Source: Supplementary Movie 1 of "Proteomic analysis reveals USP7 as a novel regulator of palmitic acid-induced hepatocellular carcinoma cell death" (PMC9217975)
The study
The authors expose HepG2 cells, a human hepatocellular carcinoma line, to 0.5 mM palmitic acid coupled to albumin (BSA), or to the vehicle alone, and use proteomics, blots, flow cytometry and imaging to ask how the fatty acid affects the cells, including their cell cycle.

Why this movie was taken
It is the control vehicle condition (BSA with ethanol, no palmitic acid), for comparison with treated cells in the other movies. Cells transiently express H2B-mCherry (red), which labels the chromosomes; grey is the bright-field image. Before filming, cells were held in 400 nM nocodazole for 16 h to enrich for prometaphase, then washed and placed in vehicle medium. Confocal time-lapse, 63x oil objective, 37 °C, 5% CO2; single panel, about 5 min between frames. The printed clock runs from 00:00:00 to 01:43:36 (h:min:s). Scale bar 25 µm.

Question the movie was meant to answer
How do the chromosomes of control cells look and behave over time, and how long does any mitotic step seen here take?

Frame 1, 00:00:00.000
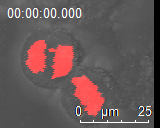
These are two touching HepG2 liver cancer cells in mitosis, rounded up, with H2B-mCherry marking their chromosomes; the spindle, membrane and checkpoint proteins are unlabelled. Normally, microtubules attach to sister kinetochores and align the chromosomes at the cell equator. Once attachment satisfies the spindle checkpoint, APC/C triggers cohesin cleavage and the sisters part. Nocodazole removes microtubules and holds cells in prometaphase; after washout the spindle must rebuild and correct faulty attachments. This vehicle movie sets the baseline for how promptly and cleanly that happens without palmitic acid.

One cell is already in anaphase: two roughly parallel chromosome sets lie about 9 µm apart, centre to centre, inside one round outline with no furrow evident. It must therefore have rebuilt a working spindle and passed the checkpoint before filming, so its anaphase onset cannot be timed here. A short chromatin projection reaches from one set into the gap, probably a trailing arm or lagging chromosome; merotelic attachments, common after nocodazole release, could produce it. The neighbour holds one compact bar about 16 µm long, most consistent with a metaphase plate, though slightly ragged and about 9 µm thick, so late alignment is possible. Its anaphase onset is the step this movie could time. The saturated H2B signal hides chromatin texture and density.

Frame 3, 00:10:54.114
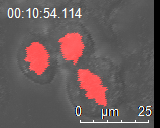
The dividing cell moves from anaphase into cytokinesis. Its chromosome sets separate from about 9 to 12 and then 13 µm, centre to centre, with most of the movement in the first half. Spindle elongation probably contributes, but the unlabelled poles prevent separating it from poleward chromosome movement. By 10:54 a deep cleft divides the cell between the sets; in animal cells, midzone signals activate RhoA to build the actomyosin ring that does this. The daughters probably remain joined by a thin bridge not resolved here.

The chromatin projection had withdrawn to a small corner by 5:27, leaving none visible in the gap before the furrow deepened, which favours a trailing arm or a late chromosome that caught up. Both sets are rounding, consistent with early telophase; the short tail now on one set lies off the midzone.

The neighbour still holds one unsplit, ragged plate, so anaphase has not begun after 11 minutes. The plate thins from about 9 to 7.5 µm, which suggests that chromosomes are still gathering at the equator, though a changing tilt could contribute. Its checkpoint may still be sensing unattached kinetochores.

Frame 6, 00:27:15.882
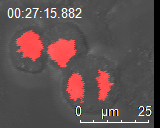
The neighbour satisfies its spindle checkpoint and enters anaphase. Its plate first rotates roughly 35° and narrows from about 7.5 to 5.5 µm by 16:21, which fits late alignment being completed; cortical dynein pulling on astral microtubules commonly turns spindles this way, though a tilt out of plane could contribute. At 21:48 the plate is broader, about 8 µm, but still one mass, so sisters may be just parting or the plate may be tilted. By 27:15 two sets lie about 10 µm apart with a clear gap and no bridge, implying clean cohesin cleavage and rapid poleward movement. Anaphase onset is thus bracketed between 16:21 and 27:15, most likely near or after 21:48. No furrow is evident yet.

The first pair's daughters stay separated by the cleft but press closer, their chromatin centres now about 12 µm apart, and the line joining them swings by about 30°. The daughters are probably pivoting on their remaining connection while re-adhering. Their chromatin masses become rounder and the tail on one becomes a blunt corner, probably as telophase nuclei reform. Their projected area does not grow, so nuclear swelling is not shown, and saturation prevents judging decondensation.

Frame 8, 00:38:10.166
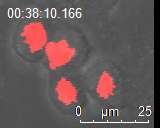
The second cell completes the same sequence as its neighbour, passing from anaphase into cytokinesis. Its chromosome sets separate from about 10 to 13 and then 14.5 µm, centre to centre, fastest in the first half, which probably includes spindle elongation. The cell looks undivided at 32:43, but by 38:10 a cleft separates two daughters, each with one compact chromatin mass and no visible chromatin left in the gap. In both cells, clear cleavage appears within about 11 minutes of sets lying 9 to 10 µm apart, a similar tempo in these two vehicle cells. Given the bracket on anaphase onset, furrowing followed it by roughly 5 to 22 minutes. The daughters' chromatin masses have tilted relative to each other, as their connection probably lets the cells pivot.

The first pair keeps pivoting, by about another 25°, and its chromatin masses, about 11 µm apart, now almost touch at the daughters' shared boundary. Bright-field contrast shows that boundary as a line between the two cells, so these are probably close-pressed, reforming nuclei in separate daughters, though the saturated signal could hide a fine bridge. The angular, indented outlines suggest lobed nuclei, not proven missegregation.

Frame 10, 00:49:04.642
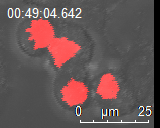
The second pair's daughters move through telophase, probably rebuilding interphase nuclei. In one, the chromatin changes from an oval about 7.5 by 10 µm to a nearly round mass about 10 µm across; its sister's broadens less. Once CDK1 substrates are dephosphorylated, envelopes normally reseal around the chromosomes, and nuclear import plus decondensation swells them. Growth mainly along the short axis fits that, although rotation of a flattened set could add to it, and saturation hides chromatin texture. Their centres draw back from about 14.5 to 14 to 12.5 µm with the boundary between the daughters still visible, so this is probably post-cleavage relaxation and re-adhesion, as in the first pair.

The first pair's chromatin masses, about 10 µm apart, now merge in outline, with a notch on one side. At 43:37 bright-field contrast still shows a continuous cell boundary crossing this contact, which favours close-pressed or overlapping nuclei in two cells over furrow regression; a fine chromatin bridge cannot be excluded. One nucleus keeps its indented edge, while its sister has become triangular, so their irregular shapes outlast early telophase.

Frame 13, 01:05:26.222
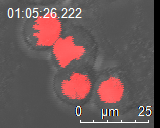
The second pair's daughters continue to rebuild their nuclei, and the slower one now catches up. Its chromatin grows from about 8 by 9.5 µm to a nearly round mass just under 10 µm across, probably through decondensation and nuclear import. Its sister stays near 10.5 µm but gains a notch by 54:31 that persists. Dark specks in that nucleus may mean H2B is spreading through a larger volume, though bleaching or focus could also cause them.

A fine, incomplete dark line now partly separates the first pair's nuclei, faint at 59:58 and more distinct at 01:05:26, while their centres stay about 10 to 10.5 µm apart. With the cell boundary seen earlier at this contact, this favours close-pressed nuclei in two daughters over a broad chromatin bridge; a fine bridge remains possible. Their clefts persist or deepen, mainly facing away from the sister. Envelopes reforming around chromosomes gathered near the spindle pole could leave such clefts: in HeLa cells, chromosome sets that bend around abnormal poles form misshapen nuclei (PMC12669695). Uneven chromosome packing after nocodazole could do so too. Lobed nuclei therefore occur without palmitic acid.

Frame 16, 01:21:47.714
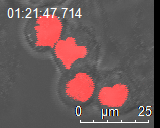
The second pair's nuclei have stopped enlarging clearly and are now mainly changing shape, consistent with late telophase or early G1. One daughter's notch shrinks steadily, leaving a smoother nucleus about 10.5 µm across. Its sister stays round until 01:10:53, then becomes heart-shaped by 01:16:20 and about 12 by 8.5 µm by 01:21:47, with a cleft on the side toward the first pair. Uneven envelope expansion or cytoskeletal pressure could reshape soft young nuclei, but rotation revealing an existing cleft would look similar. Dark specks peak at 01:16:20, when the whole field is dimmer, then fall back without vanishing, so they are weak evidence for H2B spreading.

The first pair's nuclei stay closely pressed, with only a broken thin line between them, and their centres reach about 11 µm. One loses its deep clefts, whereas its sister keeps distinct lobes more than 70 minutes after cleavage, so lobes can be remodelled or endure. No detached chromatin fragments are visible. Cell rims soften and the indentation between the two pairs becomes shallower, probably as the daughters spread and re-adhere, though focus may contribute.

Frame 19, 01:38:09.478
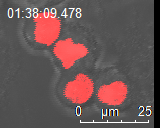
The four daughter nuclei go on remodelling, probably in early G1, and none shows renewed chromosome condensation or division. The first pair's nuclei now come fully apart: a continuous gap opens between them by 01:27:14 and is at least about 1 µm wide by 01:38:09, as their centres move from about 11 to 12 µm apart. This argues against any broad chromatin bridge between them. Nuclei recentring within spreading daughters could produce it, though rotation could contribute.

The lobed nucleus of this pair also changes. By 01:27:14 its deep clefts are shallower, and by 01:38:09 its lobes are broader and blunter, while the nucleus spans about 13.5 µm. Clefts filling without retraction of the tips fits continued import and chromatin decondensation pushing out a still-pliable envelope. Its sister loses a remaining side nick. The lobes are therefore softening about 87 minutes after cleavage was seen, without having disappeared.

In the second pair, the heart-shaped nucleus keeps only a shallow dip, while its sister regains a slight shoulder, so smoothing is not one-way. Their centres stay about 12.5 µm apart. Dark specks still give no firm evidence of H2B dilution, and no distinct micronucleus is resolved.

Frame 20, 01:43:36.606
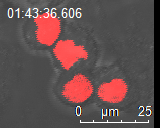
The four daughter nuclei stay in an interphase-like state, probably early G1, and mainly change contour. In the first pair's lobed nucleus, one lobe broadens and merges into the nuclear body, while the cleft facing the second pair deepens and leaves a hooked lobe beside it. Its sister regains a shallow indentation on its outer side. Lobe softening is therefore not steady: about 93 minutes after cleavage was seen, these envelopes are still being reshaped, perhaps by cytoskeletal forces, although rotation could contribute. The two nuclei remain fully apart, with centres about 12 µm apart and a gap of at least about 1 µm.

The second pair's nuclei barely change in size. Their specks increase as the whole field dims, and the older first pair shows few, so specks do not track time since mitosis.

Overall, vehicle cells separate their chromosomes without a persistent visible bridge and cleave within about 11 minutes of clear anaphase. The full duration of prometaphase and metaphase cannot be measured, because it began before filming.

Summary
Mitotic cells hold sister chromatids together until kinetochores attach to spindle microtubules. The satisfied checkpoint then lets APC/C trigger cohesin cleavage, and an actomyosin ring divides the cell. Here two touching HepG2 cells, recovering from nocodazole, complete this sequence, with only H2B-mCherry reporting directly.

The first is already in anaphase at 00:00; its short chromatin projection retracts, and a deep cleft separates its daughters by 10:54. The second keeps a plate-like, unsplit chromosome mass through at least 16:21, rotating as it narrows. Its sisters are clearly apart at 27:15, and a cleft follows between 32:43 and 38:10.

The daughters then draw closer, the first pair pivoting until its nuclei touch. The second pair's chromatin rounds and broadens, probably as envelopes reseal and nuclei import protein: by 49:04 one nucleus is nearly round, and its sister follows by 01:05. The first pair's nuclei move apart again, with a full gap from 01:27. All four nuclei are separate and interphase-like by 01:43:36, probably in early G1, while their contours, especially one lobed nucleus, keep changing.

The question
The movie answers partly. Control chromosomes form a compact, slightly ragged plate, part into two sets and become four nuclei, with no persistent bridge or detached fragment resolved (00:00, 27:15, 49:04, 01:43:36). The second cell spends at least 16 minutes of filming before anaphase, which begins between 16:21 and 27:15; cleavage becomes visible roughly 5 to 22 minutes later. In both cells a clear cleft appears within about 11 minutes of well-separated sets. Prometaphase and total mitotic duration cannot be measured because both began before filming. Two cells, saturated H2B signal and nocodazole history limit this baseline, and palmitic acid's effect needs the treated movies.

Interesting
First, one first-pair nucleus stays lobed for over 90 minutes after cleavage, while the second pair is rounder. It descends from the chromosome set that bore the early projection, so disturbed segregation may have shaped its envelope. The lobing is clear, the link speculative; its sister was also deeply cleft until about 01:21. Lamin and kinetochore imaging, with and without nocodazole, would test it.

Second, the neighbours enter anaphase at least 16 minutes apart despite sharing the washout. Differing attachment repair could delay checkpoint satisfaction, though different mitotic entry times or drug clearance could too. The asynchrony is certain, its cause unknown. Mad2 or cyclin B1 reporters, filmed from washout, would distinguish these.

Third, sister chromatin centres move back together after cleavage, from about 14.5 to 12.5 µm in the second pair and from 13 to 10 µm in the first. The first pair then separates again to about 12 µm, whereas the second holds its spacing. Spindle disassembly, re-adhesion or a persisting intercellular bridge could drive the approach, and nuclear recentring in spreading daughters the later separation. I am fairly confident of both movements, although out-of-plane tilt could exaggerate them. Three-dimensional imaging with tubulin and membrane markers, plus bridge ablation, would test this.

